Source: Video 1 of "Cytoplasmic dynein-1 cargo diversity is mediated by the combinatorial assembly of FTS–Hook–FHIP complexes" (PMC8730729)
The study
The motor dynein carries many cargos along microtubules. One set of adaptors that can link it to cargo is the FHF complex, made of FTS, a Hook protein and a FHIP protein. Human cells have three Hooks and four FHIPs. The authors study what the different FHIPs bind and where they are in cells.

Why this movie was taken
To look at two of the FHIPs in living human U2OS cells. Left panel: FHIP1B knockout cells expressing FHIP1B-TagRFP-T-V5. Right panel: FHIP2A knockout cells expressing FHIP2A-TagRFP-T-V5. Each panel is a separate cell line with one fluorescence channel in grey; brighter means more tagged FHIP. No organelle or microtubule marker is shown. Dotted lines mark the cell outlines. Spinning-disk confocal, single plane, one image every 0.5 s; the printed clock runs from 0.0 to 30.0 s. Scale bar 5 µm.

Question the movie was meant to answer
Where in the cell is each tagged FHIP found, what does its signal look like, and what does it do over time?

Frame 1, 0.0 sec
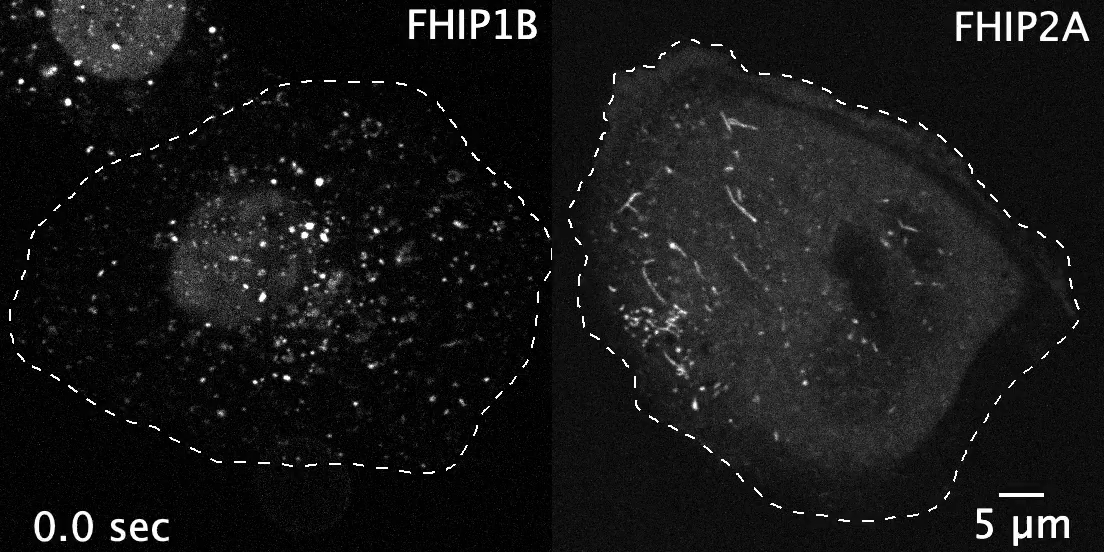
Dynein walks toward microtubule minus ends, which in most interphase cells gather near the nucleus, and adaptors determine what it carries. In the FHF complex, Hook proteins activate dynein through their N-terminal half, while FTS and a FHIP bind the Hook's C-terminal end. In earlier work, the FHIP1B-containing complex was listed among the effectors of Rab5, the early-endosome GTPase (PMC6639074). Each tagged FHIP replaces the missing endogenous protein, so the movie asks whether swapping the FHIP changes the membrane chosen and how it moves.

The two proteins already sit on different structures. FHIP1B occupies many separate puncta of varied brightness, dense beside the nucleus and scattered to the periphery, plus a few small rings and an occasional faint strand about 3 µm long. Rings suggest protein on the surface of enlarged vesicles, probably endosomes, though no marker confirms this. A diffuse FHIP1B-channel signal also fills the nucleus, perhaps free tag or a nuclear pool.

FHIP2A has a strong cytosolic haze, suggesting that much of it is soluble; the haze dips in irregular central areas that probably mark the nucleus. A smaller bound pool sits on puncta and thin tubules several micrometres long, some apparently branched. These are densest in a tangled cluster near one edge, but single tubules also lie deeper in the cell. They are probably membrane tubules drawn out along microtubules; protein coating the microtubules themselves is the alternative. Motion must come from later frames.

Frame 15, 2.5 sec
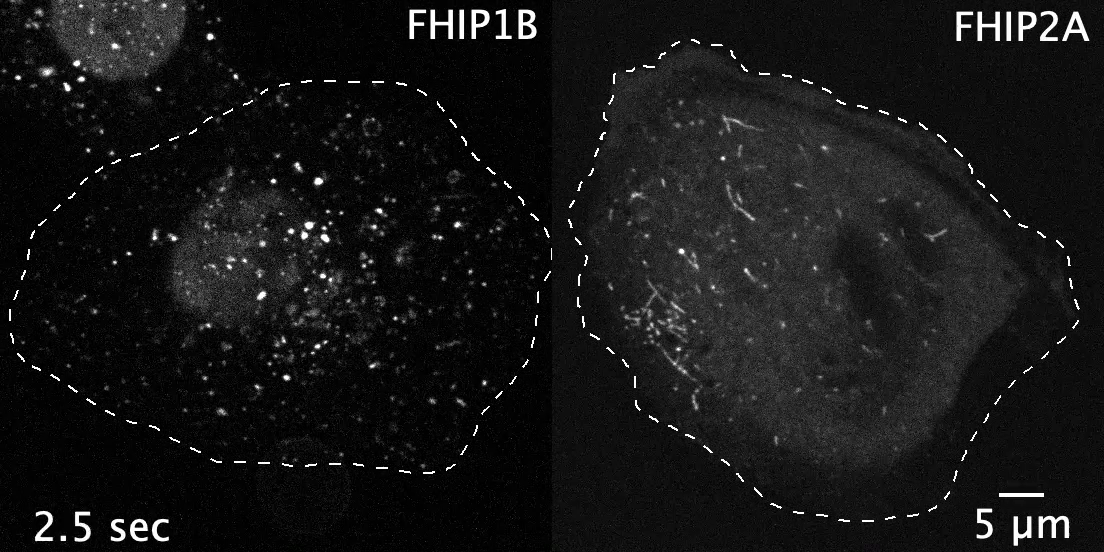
FHIP2A rides on structures that remodel within seconds, which strengthens the case for motor-pulled membrane tubules. Beside the peripheral cluster, one tubule lengthens from about 4 to 7 µm in 1.5 s, then looks less continuous. A tubule with a bright bulb at one end draws out a thin tail that bends back into a V and then shortens. A short rod deeper in the cell shifts about 3 µm within 2 s and then bends into a V; both rates are in the range of motors. Growing microtubules usually extend several-fold more slowly, so a simple coat on growing microtubules fits poorly, although movement through the single focal plane could mimic some length changes. Several other tubules, including the long one in the cell interior, largely hold their place, so pulling is intermittent or some are tethered.

FHIP1B's carriers are calmer: the bright juxtanuclear puncta and the rings barely move, while some small puncta shift. Neither cell shows net inward movement yet, and without polarity markers, dynein and kinesin contributions cannot be separated.

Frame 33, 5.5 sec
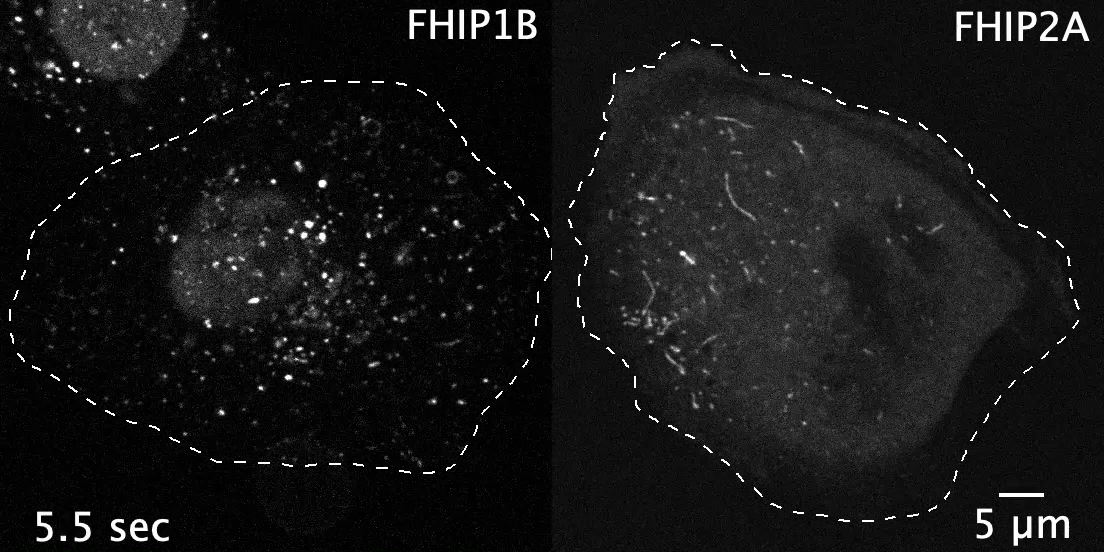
Both FHIPs sit on carriers that combine long pauses with short, fast runs, as expected for membranes whose motors engage only intermittently. Near the upper edge of the FHIP2A cell, a compact carrier travels about 3 µm in 2.5 s and becomes a short rod before slowing, so stretching accompanies transport. The long interior tubule stays anchored along its track, yet changes from broken and kinked to one smooth curve about 6 µm long, as a membrane under tension would. Meanwhile the peripheral tangle loses its long filaments, leaving short pieces and dots around one bent tubule. Retraction or fission could cause this, though tubules tilting out of the single plane would look similar.

FHIP1B's smaller carriers run as well. Below the nucleus, a punctum covers nearly 4 µm between 3.5 and 5.5 s, speeding up and stretching into a short strand as it closes on the nuclear edge, while a larger carrier beside its track stays put. Farther out, a faint punctum runs about 3 µm toward the nucleus in 1.5 s. Inward runs would suit dynein, since minus ends usually lie near the nucleus, but polarity is unmarked here. Most bright FHIP1B puncta and the rings still hold position.

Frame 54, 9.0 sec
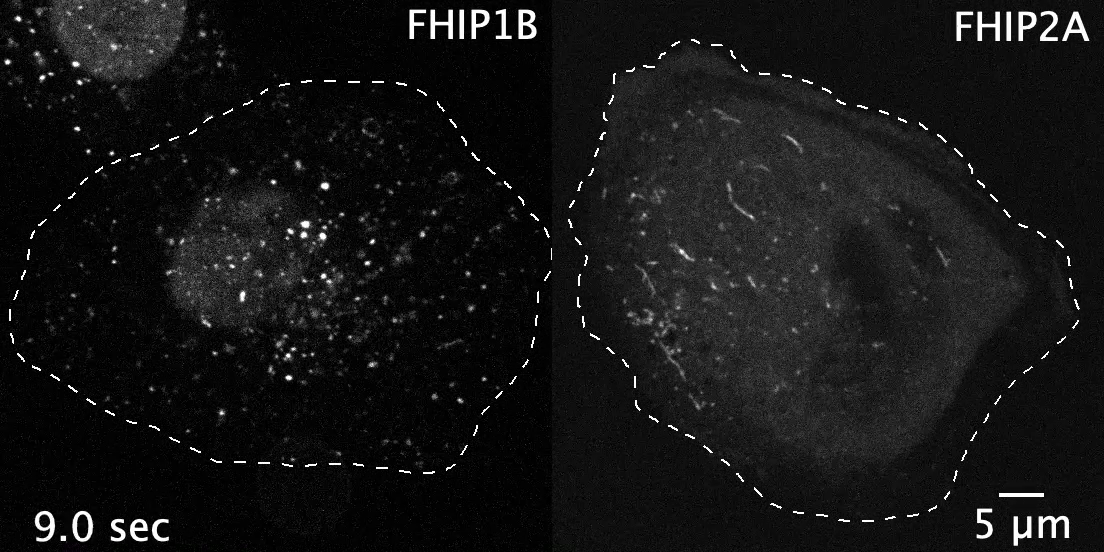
FHIP2A's tubules keep being reshaped while partly anchored, as expected if motors pull on a membrane at several points. The long interior tubule gains a side arm nearly 2 µm long within about half a second and holds a three-way Y until about 7 s. Its outer arm shortens at the same time, taking the main strand from about 6 to 4.5 µm by 7.5 s; it then returns to a single strand that regrows to about 5 µm and ends up kinked. Probably a motor drew a branch along a crossing microtubule and it then retracted or detached; a separate tubule passing across is the alternative. At the peripheral tangle, filaments have reappeared, including a beaded strand several micrometres long, so its earlier loss was a reversible change in shape or focus, not lasting breakdown. The bulbed carrier has again drawn into a thin, bent tail.

FHIP1B's carriers remain mostly compact and in place. An elongated one overlying the nucleus turns by nearly a right angle over 3.5 s but travels only about 1.5 µm, suggesting a tethered carrier pivoting, through either motor tugging or passive drift.

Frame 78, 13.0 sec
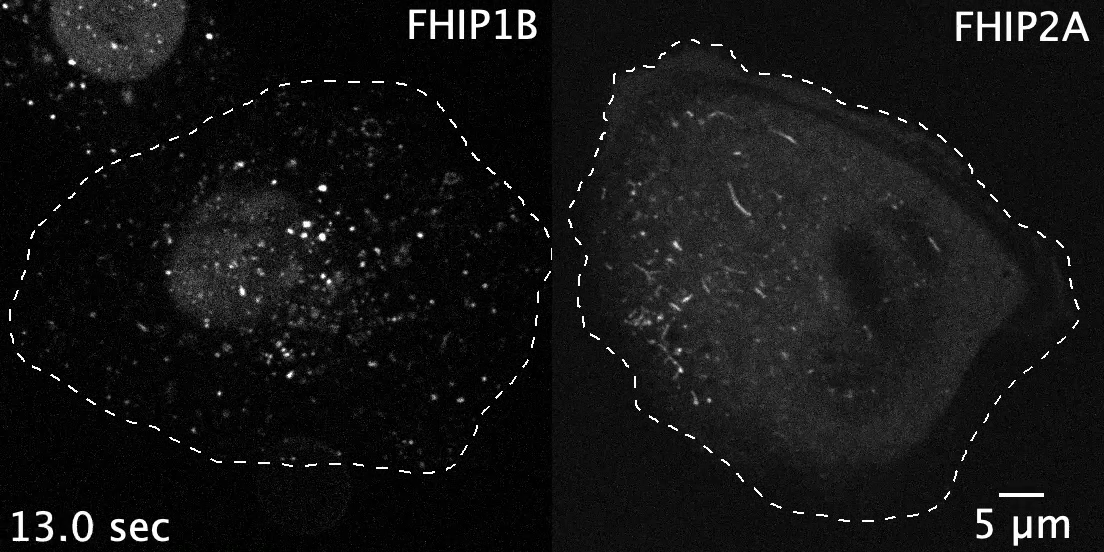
FHIP2A's tubule population keeps turning over in shape while staying in the same peripheral region, so local pulling and recoil dominate over long-range delivery. Around the cluster, strands merge into a more netlike tangle by about 11 s, long thin filaments stand out just above it near 12 s, and by 13 s mostly short rods and dots remain. This repeats the earlier cycle, fitting reversible extension and retraction, though fission or movement out of the plane is still possible. The long interior tubule alternates between kinked and smooth, looks briefly forked again near 12 s, then ends as a single smooth strand, shortened from about 6 µm at 11 s to 4.5 µm. The recurring kink suggests tension that rises and relaxes between attachment points. A faint new strand also comes into view between the cluster and the nucleus from about 12 s.

FHIP1B's brightest juxtanuclear puncta and rings stay in place, but another bright carrier nearby slides almost 2 µm toward the nucleus between 11.5 and 13 s and stops. A small punctum away from the nucleus, in view by 11.5 s, is a rod about 1 µm long at 13 s, so its carriers can also stretch, but far less than FHIP2A's. Population-wide inward transport is still not evident in either cell.

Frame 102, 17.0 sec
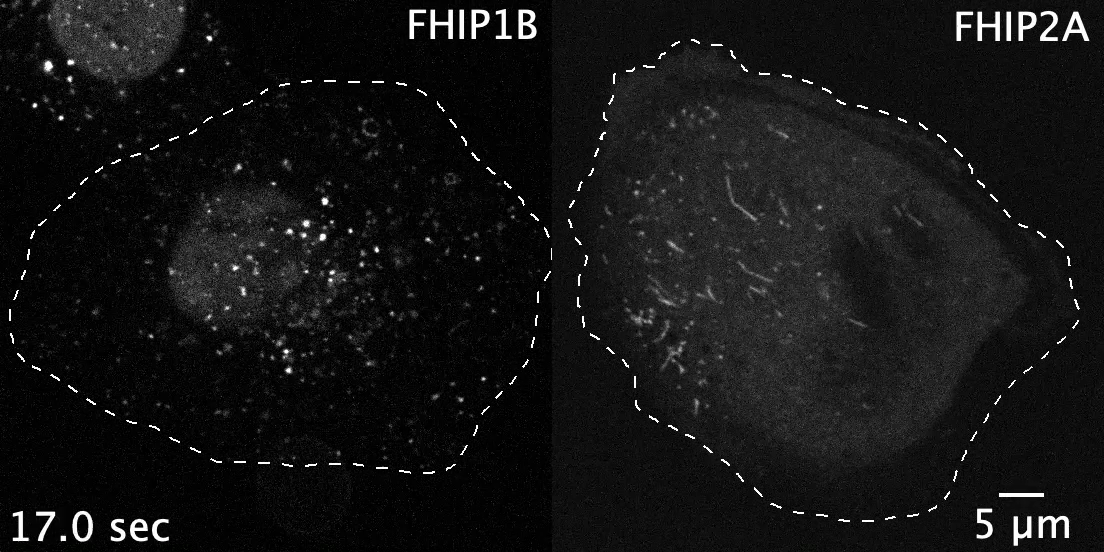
FHIP2A's tubules now split into two behaviours: one extends and bends while anchored, another slides as a whole. The faint strand between the cluster and the nucleus sharpens into a tubule about 4–5 µm long by 14 s and starts moving inward, its leading end gaining about 3 µm by 17 s while its tail kinks behind. A motor-driven carrier led from its inner end would look like this, and the direction would suit dynein, though polarity is unmarked.

The long interior tubule instead shortens to about 3.3 µm near 14 s, kinks by 15.5 s, and is a sharply angled strand of about 6 µm at 17 s. One end probably follows a second microtubule while a contact holds the bend, though some of the length change could be membrane entering the focal plane. More short rods are also visible between the cluster and the cell interior, and one appears at the dim nuclear area by 14 s.

FHIP1B's rod away from the nucleus rounds into a punctum within half a second, shifts about 1 µm, then pauses until at least 16 s. It probably recoiled as pulling force dropped, or simply rotated end-on. Farther out, another punctum runs more than 5 µm between 14 and 17 s, neither clearly inward nor outward. The brightest juxtanuclear puncta and rings hold position.

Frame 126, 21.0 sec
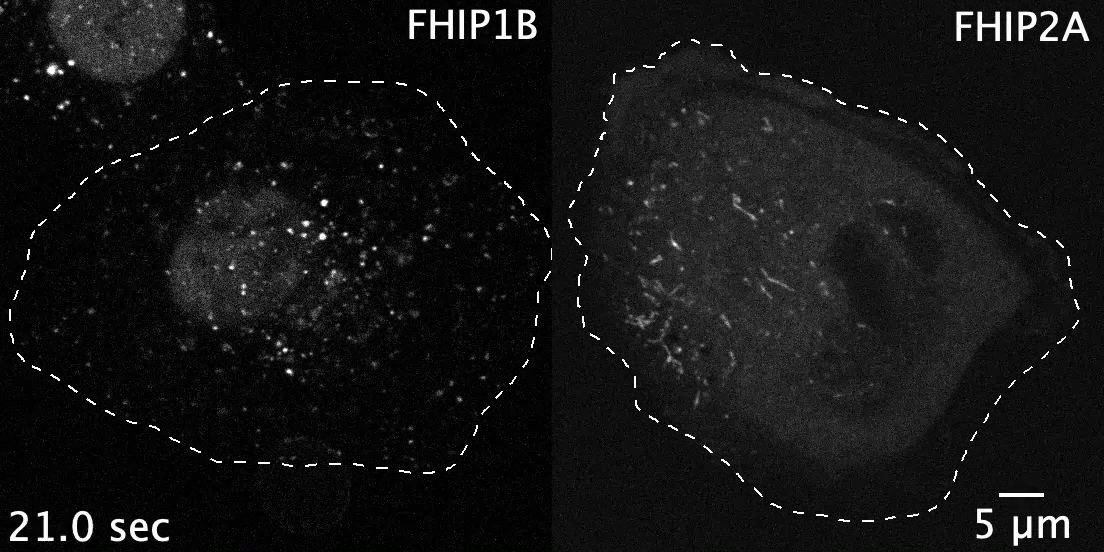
FHIP2A's sliding tubule keeps travelling inward, another 2–3 µm between 17 and 21 s, while holding its 4–5 µm length. A second strand beside it collapses to a spot near 19 s and draws out again by 21 s. A short rod leaving the cluster also moves nearly 4 µm deeper over the same 4 s. Steady travel at roughly 0.6–0.9 µm/s, slower than the fast runs seen earlier, suggests motors working against drag or in opposition.

The long interior tubule does the opposite and gives up the length it had gained. It peaks near 8 µm at 17.5 s, falls to about 4 µm by 19 s, and its outer arm then folds back beside the main strand as a hairpin at 20–20.5 s. By 21 s about 3.3 µm remains, with a bright end at the former bend. Probably the membrane let go of its outer pulling point and recoiled to a contact that still holds. Meanwhile the peripheral cluster draws out again into a branched mesh, so shortening in one tubule is local, not a cell-wide loss of pulling.

FHIP1B's bright juxtanuclear puncta still hold position, but a small punctum starting near the nucleus covers about 3 µm outward between 20 and 21 s, probably kinesin-driven. The elongated carrier over the nucleus resolves into two puncta just under 1 µm apart; fission, or two adjoining endosomes easing apart, would look the same.

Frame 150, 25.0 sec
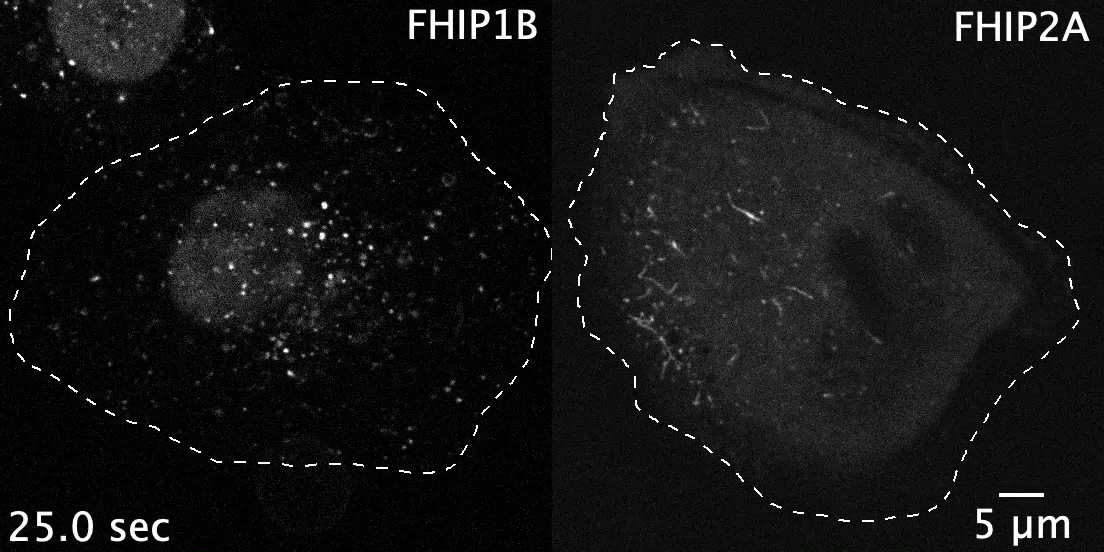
FHIP2A's sliding tubule advances a further 3 µm toward the nucleus by 25 s, so its inward travel has now lasted more than ten seconds along one gently curved path. Between 24 and 24.5 s it shortens from nearly 6 to about 3.5 µm and leaves a small piece where its tail had been, probably because the trailing end broke off or snapped back. The tubule continues without it, which places the driving force toward its inner end.

The long interior tubule is drawn out again, so the withdrawal near 19 s was another swing of a reversible cycle rather than lasting loss. It is hooked at 21.5 s, an open hook at 22 s, and a strand of nearly 5 µm by 25 s, with FHIP2A bright along its inner part. Probably motors re-engaged the membrane while a contact held, though the tubule settling into the focal plane could add to the length.

FHIP1B's small punctum continues its outward run for another 4 µm until about 22.5 s, nearly 3 µm/s, so FHIP1B carriers can leave the nuclear region fast even while the bright ones stay. Its two puncta over the nucleus remain about 1 µm apart, so separation has stalled and fission gains no support. Bright carriers beside the neighbouring cell's nucleus rearrange by about 2 µm, so bright FHIP1B carriers are not inherently immobile.

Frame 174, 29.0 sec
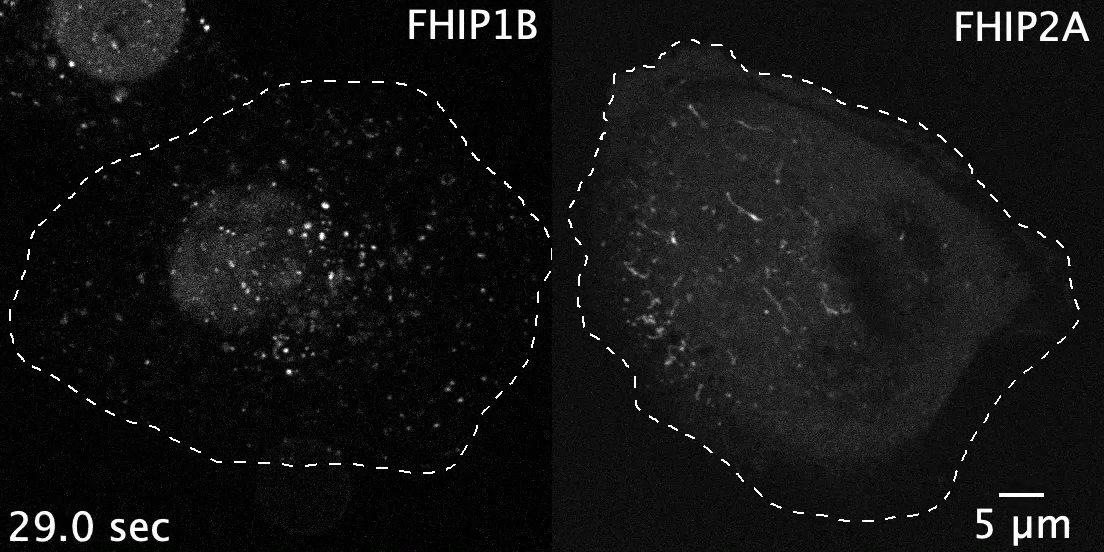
FHIP2A's sliding tubule completes its inward trip. It covers another 3–4 µm, meets a second strand at the edge of the dim nuclear area at 28–28.5 s, and by 29 s merges there into a hooked, clumped carrier. Since 13 s it has travelled about 11 µm at roughly 0.7 µm/s, so some FHIP2A tubules are transported over a good part of the cell and not only reshaped. Dynein would be the natural driver, but polarity is unmarked.

The long interior tubule stretches the same way and springs back. Its outer end stays put while its inner end reaches out, taking it from about 5 µm at 26 s to 6 µm at 27 s and back to about 4.5 µm by 28 s. Just ahead, a small punctum that had sat beside its inner end leaves at 25.5–26 s and runs inward at about 3 µm/s, joining another spot on the same line. The tubule probably followed the same track and was then released. The peripheral mesh breaks into short pieces between 28 and 29 s, much as before.

FHIP1B's brightest juxtanuclear puncta and a peripheral ring hold position. Neither FHIP population shifts inward overall, so single deliveries are balanced by other movement or are too few to count.

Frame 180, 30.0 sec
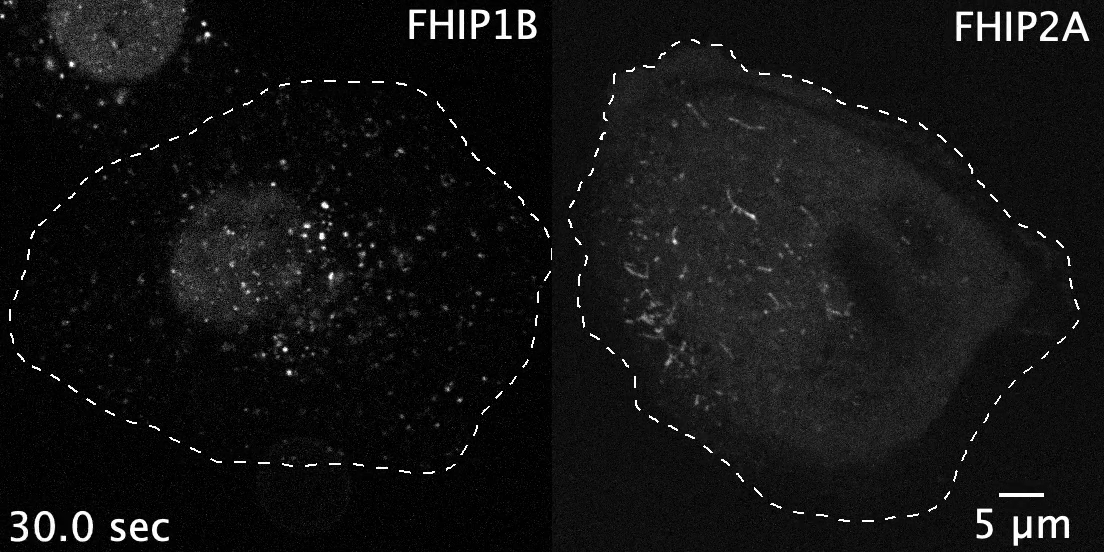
FHIP2A's anchored tubules are still being reshaped as the movie ends. The long interior tubule keeps its place and its bright inner part, but by 30 s it has a sharper kink and a side spur of about 1 µm at the bend. This resembles the earlier Y and probably marks a second pulling site, although a small carrier touching the strand would look the same. Nearer the cell centre, a strand of about 5 µm thins by 29.5 s and leaves a piece of about 2 µm, through recoil, fission or loss of focus. The hooked carrier formed at the nuclear edge persists, so the tubule that arrived there has not moved on, and the peripheral cluster stays tangled.

FHIP1B's bright juxtanuclear puncta hold position, while a smaller one stretches and runs about 3 µm toward the nucleus between 28.5 and 30 s. Across 30 s, FHIP1B marks mostly compact, endosome-like carriers with brief runs either way, whereas FHIP2A marks tubules above a cytosolic pool, some anchored and reshaped and at least one carried inward. This fits the two FHIPs choosing different membranes, but membrane identity and dynein's role need markers and perturbations.

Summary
FHIP proteins bind the Hook-FTS part of an adaptor that can link dynein to cargo, so the choice of FHIP could decide which membrane is carried. From 0 s the two proteins sit on different structures. FHIP1B marks many compact puncta and a few rings, and most bright puncta beside the nucleus hold position through 30 s. Smaller carriers run both ways: nearly 4 µm toward the nucleus by 5.5 s, and about 7 µm outward between 20 and 22.5 s. FHIP2A has a cytosolic haze, puncta and tubules several micrometres long, densest at one side of the cell. Its long interior tubule stays anchored while it branches (6–7 s), shortens (14 s), extends to nearly 8 µm (17.5 s), folds back (20 s), is redrawn (25 s) and stretches and recoils again (26–28 s). A neighbouring tubule instead slides about 11 µm inward between 13 and 29 s and joins a clump at the edge of the probable nucleus. Motors probably pull both, one against a fixed contact and one freely. Neither population accumulates inward overall, and focus changes could explain some length changes.

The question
The movie answers the question clearly for appearance and partly for location and behaviour. FHIP1B is on discrete puncta and small rings, dense beside the nucleus and scattered outward. It is mostly compact and stationary over 30 s, with occasional fast runs inward (3.5–6 and 28.5–30 s) or outward (20–22.5 s). FHIP2A is partly diffuse in the cytosol and partly on puncta and tubules, richest near one edge but also deeper in the cell. These extend, bend, branch and shorten within seconds, and at least one travels steadily inward at about 0.7 µm/s. The movie does not identify either membrane or show that dynein moves it, and it compares only a few cells.

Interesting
1. Two FHIP2A tubules close together behave differently: one cycles in length while keeping its place, the other travels about 11 µm inward and sheds its tail on the way. Similar motor pulling with or without a tether, such as an organelle contact, could explain both. The motions are clear, the mechanism a guess. Fast volumetric imaging with microtubule and ER markers, plus acute dynein or kinesin inhibition, would test it.

2. FHIP2A's peripheral cluster stays at one side while its strands come and go. It could be a local source of tubules, perhaps early secretory membrane: FHIP2A and Rab1A mark many of the same tubules in another movie of this study, and later work found that Rab1 binds FHIP2A on membranes (PMC12772502). Persistence is clear in this one cell, the cluster's identity uncertain. Rab1A, ER-exit-site and endosome markers in many cells would test it.

3. FHIP1B carriers run both toward and away from the nucleus. One adaptor could serve both directions, since Hook3 in an FHF complex also binds the kinesin KIF1C (PMC11996680). Both directions are clearly seen; the motors are inferred. Separately, FHIP1B-channel signal fills the nuclei, also in another movie of this line, and could be a nuclear pool, cleaved tag or autofluorescence. KIF1C and dynein depletion would test the first; untagged controls and V5 staining the second.

